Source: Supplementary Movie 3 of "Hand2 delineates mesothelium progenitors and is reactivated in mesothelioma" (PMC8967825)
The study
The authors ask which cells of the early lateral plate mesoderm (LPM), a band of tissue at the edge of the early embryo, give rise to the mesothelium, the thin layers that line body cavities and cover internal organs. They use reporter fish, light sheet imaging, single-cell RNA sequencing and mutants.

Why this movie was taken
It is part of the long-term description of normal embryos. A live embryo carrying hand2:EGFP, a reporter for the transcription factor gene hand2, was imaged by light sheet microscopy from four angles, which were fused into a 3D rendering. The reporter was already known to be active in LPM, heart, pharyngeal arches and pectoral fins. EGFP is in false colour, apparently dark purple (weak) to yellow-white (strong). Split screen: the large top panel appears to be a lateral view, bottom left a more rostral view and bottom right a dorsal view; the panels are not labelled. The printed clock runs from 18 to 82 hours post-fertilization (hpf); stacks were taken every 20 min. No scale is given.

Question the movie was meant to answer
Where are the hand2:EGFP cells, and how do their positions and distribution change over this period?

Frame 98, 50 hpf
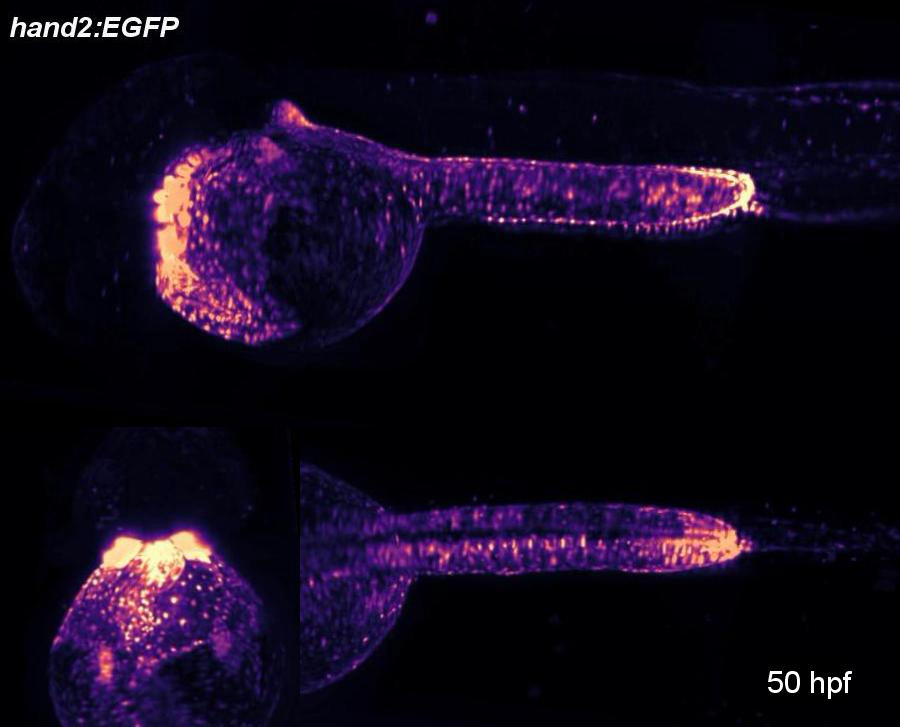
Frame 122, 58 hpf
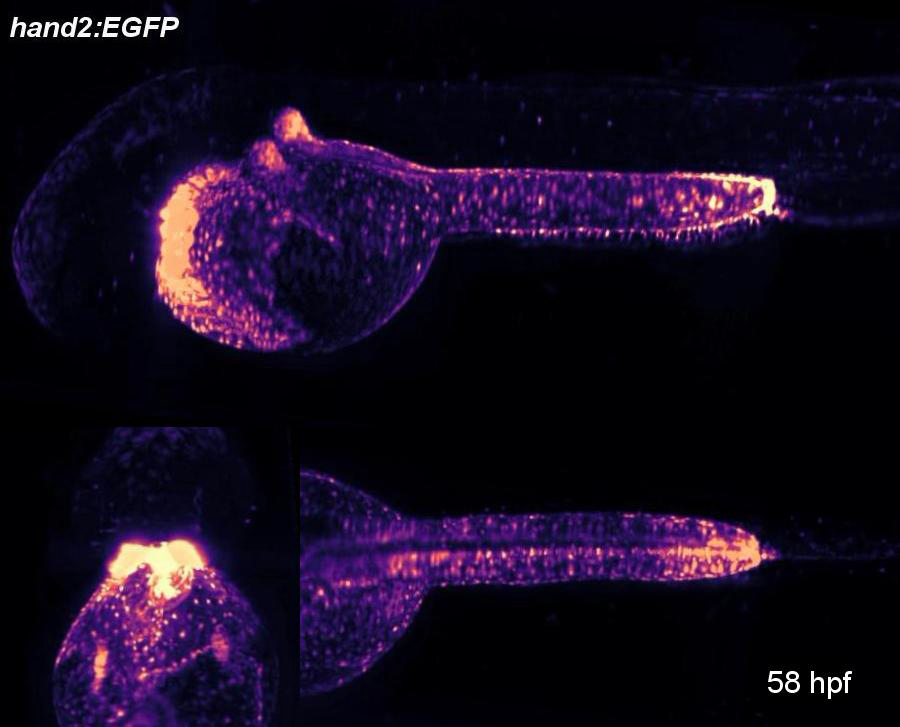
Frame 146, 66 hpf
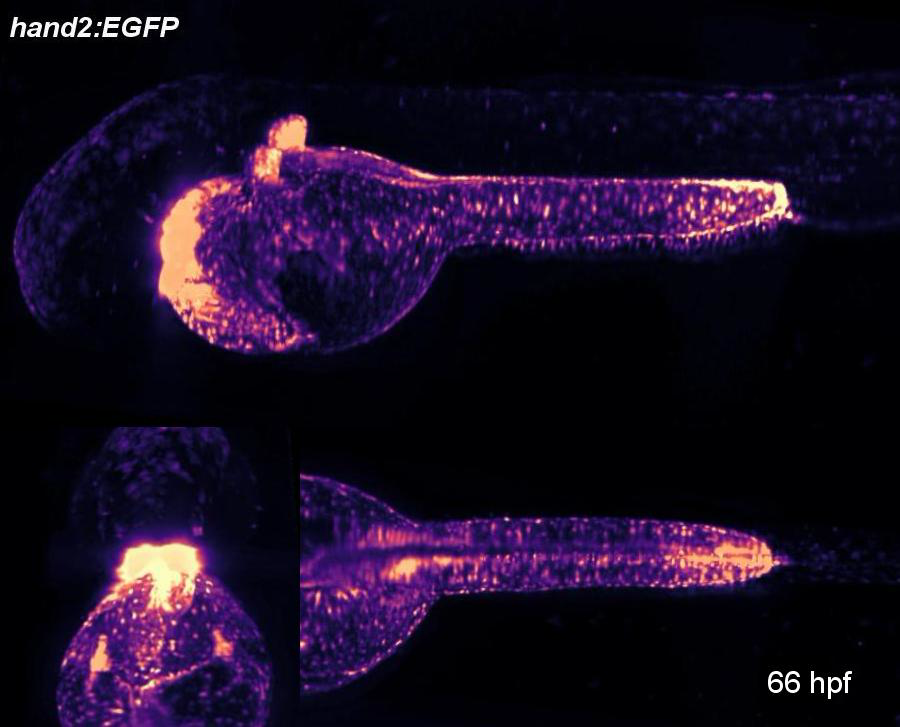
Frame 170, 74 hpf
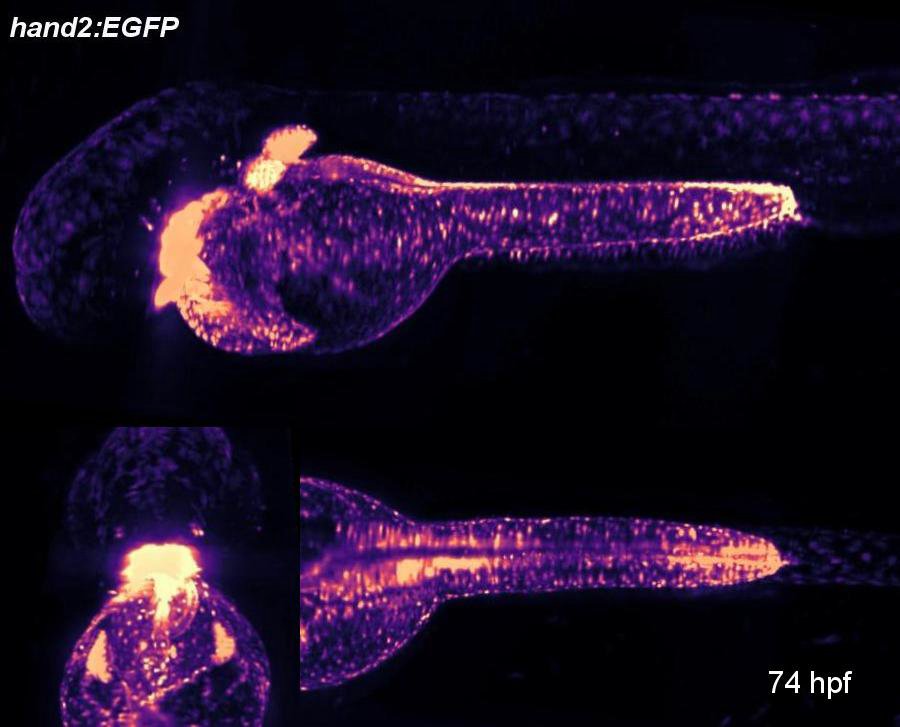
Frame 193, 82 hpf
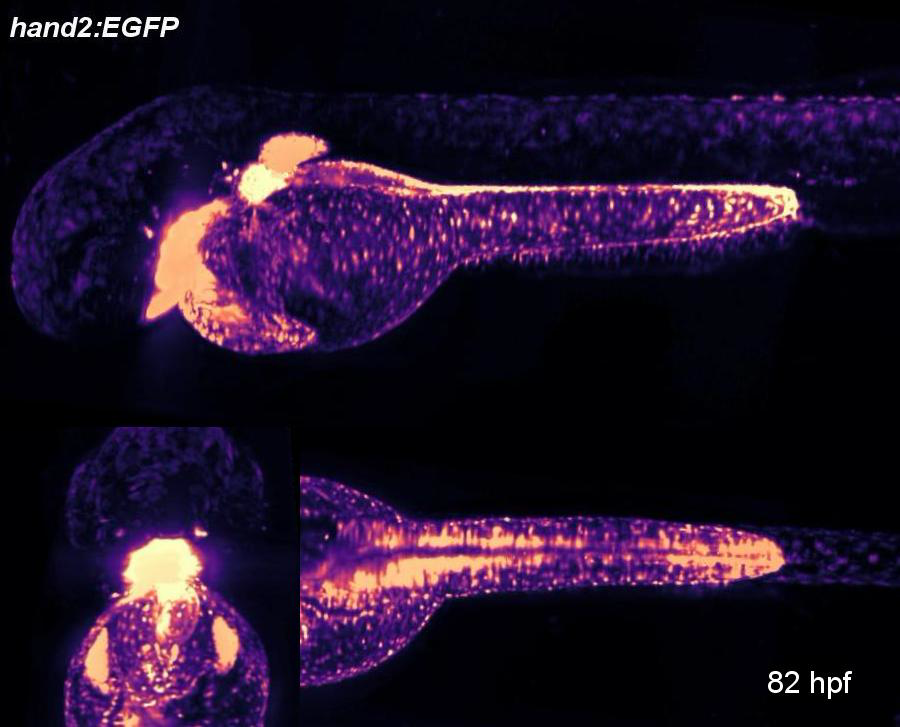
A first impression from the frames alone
A nearly stationary pericardial margin faces a second hand2:EGFP population, with a closing corridor and an early thin streak between them. Seen: the anterior sheet largely stops advancing after about 42 hpf, while sparse cells become denser over the rear and upper yolk. From about 52 hpf a thin streak leaves the margin near the fin base and crosses the yolk. It later breaks into separate cells, and the dark area shrinks to a narrow, weakly labelled strip by 82 hpf. Inference: cells probably line up along a border, plausibly that of the common cardinal vein, and fill in behind it, so pericardial and yolk-covering mesothelium would meet at a vessel instead of spreading as one sheet. Late switch-on of EGFP in resident cells is the main alternative.

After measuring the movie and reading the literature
Yolk lining front sits beside shrinking blood stream
In one zebrafish embryo, the front row of cells that will line the belly cavity lies along the rear edge of the blood stream crossing the yolk, and the whole lining shifts forward while that stream narrows, so the gap between belly lining and heart sac shrinks.

First, what is missing: this is one embryo, without an endothelial marker, cell lineage or circulation-free control. The test for a specific link between blood edge and cell front did not support it.

Two cell sheets spread over the yolk of the early zebrafish: a front one that will enclose the heart and a rear one that will line the belly cavity. The first reader saw a dark corridor between them, a thin streak and a slow closing, and guessed at a vein.

The observation holds. The streak appears at about frames 100-104 (51-52 hpf) and breaks into separate cells from about frame 140. The pericardial margin creeps rather than stops. The dark area shrinks seven-fold at a fixed threshold but only about two-fold once brightening is allowed for. The streak is the front row of the rear population; in the main view it touches the pericardial margin, while in Movie 2 blood lies between.

Movie 2 carries a blood marker and is very probably the same embryo, so it tests the border but is no replicate. On 5 of 5 lines across the streak, a front row lies at the rear shoulder of the blood stream in 41-91% of tracked frames, with one later segment at 31%; rows well behind score 0%. Position at the border is therefore specific.

Movement is not. Streak and blood edge shift at similar rates over 21 hours, but 21 of 24 tracked rows move forward, including those far behind. With the trend removed, the front correlates positively with one definition of the edge on 4 of 5 lines and negatively with the other on 5 of 5. Its distance to the half-maximum edge also changes sign. A shared tissue shift during stream narrowing explains this as well as any control by the vein. Reporter brightening contributes: 9 of 24 tracks brighten at least 1.3-fold. Bleed-through is unlikely, because EGFP is dark where mCherry is strongest.

The source paper already states the main point: the circulation valley, later the common cardinal vein, splits parietal peritoneum from pericardium, with Supplementary Fig. 7 devoted to it. Figs. 3, 5 and 6 and Supplementary Fig. 8 add nothing on the streak. No closer paper was found.

So the guess about the border was right and is published. That cells line up there and fill in behind, or that the vessel holds them, is untested. The open question: in embryos without circulation, does the peritoneal front stop at the same place?

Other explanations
1. Whole-tissue shift (sinking, yolk shrinkage) moves stream, front and trailing rows together. For: trailing rows move at similar rates, the fin base sinks 37 px. Against: the streak patch exceeds the fin base by ~25 px, and the stream itself narrows. This explains the co-movement without any vessel-front link; 0.45 as the main cause of movement. It does not alter the front's position at the stream edge.
2. Late EGFP switch-on in resident cells. For: 9 of 24 tracks brighten at least 1.3-fold, including three front rows at 1.86, 2.45 and 1.48; the sheet brightens two-fold. Against: 21 of 24 tracks move. Likely a contributor to density and to the streak's first appearance; 0.15 as the main cause.
3. mCherry bleed-through or blood autofluorescence. Against: EGFP is dark where mCherry is strongest and the streak resolves into cells. 0.02.
4. Streak belongs to the pericardial sheet. For: it touches that margin in the main view. Against: in Movie 2 it joins the rear/fin-base population, with blood between. 0.05.
5. Streak cells are reporter-positive vein-edge endothelium. No marker; not excluded. 0.1.

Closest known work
Nearest, opened: PMC8967825 (the source). Same: two populations split by the blood valley and later vein. Left as new: the streak, its onset, its position at the stream's rear shoulder measured over time, and the shared forward drift.
PMC11632009: keyword search of its text only; no mention of Cuvier or common cardinal. PMC5132343: abstract only; hand2 and vein formation in posterior mesoderm, not the yolk lining.
The source's reference 117 on the vein was not found or read. Searches gave nothing closer.

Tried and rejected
Automatic margin and gap edges in the main movie failed in many frames after ~100; those values discarded.
A first streak tracker slipped after frame 165; replaced.
Scaled dark area is noisy and correlates weakly with blood area (r = 0.43).
My first version treated matching slopes as evidence of a specific front-blood link; trailing rows and detrending do not support that, and the claim is withdrawn.
Lead or lag could not be resolved.

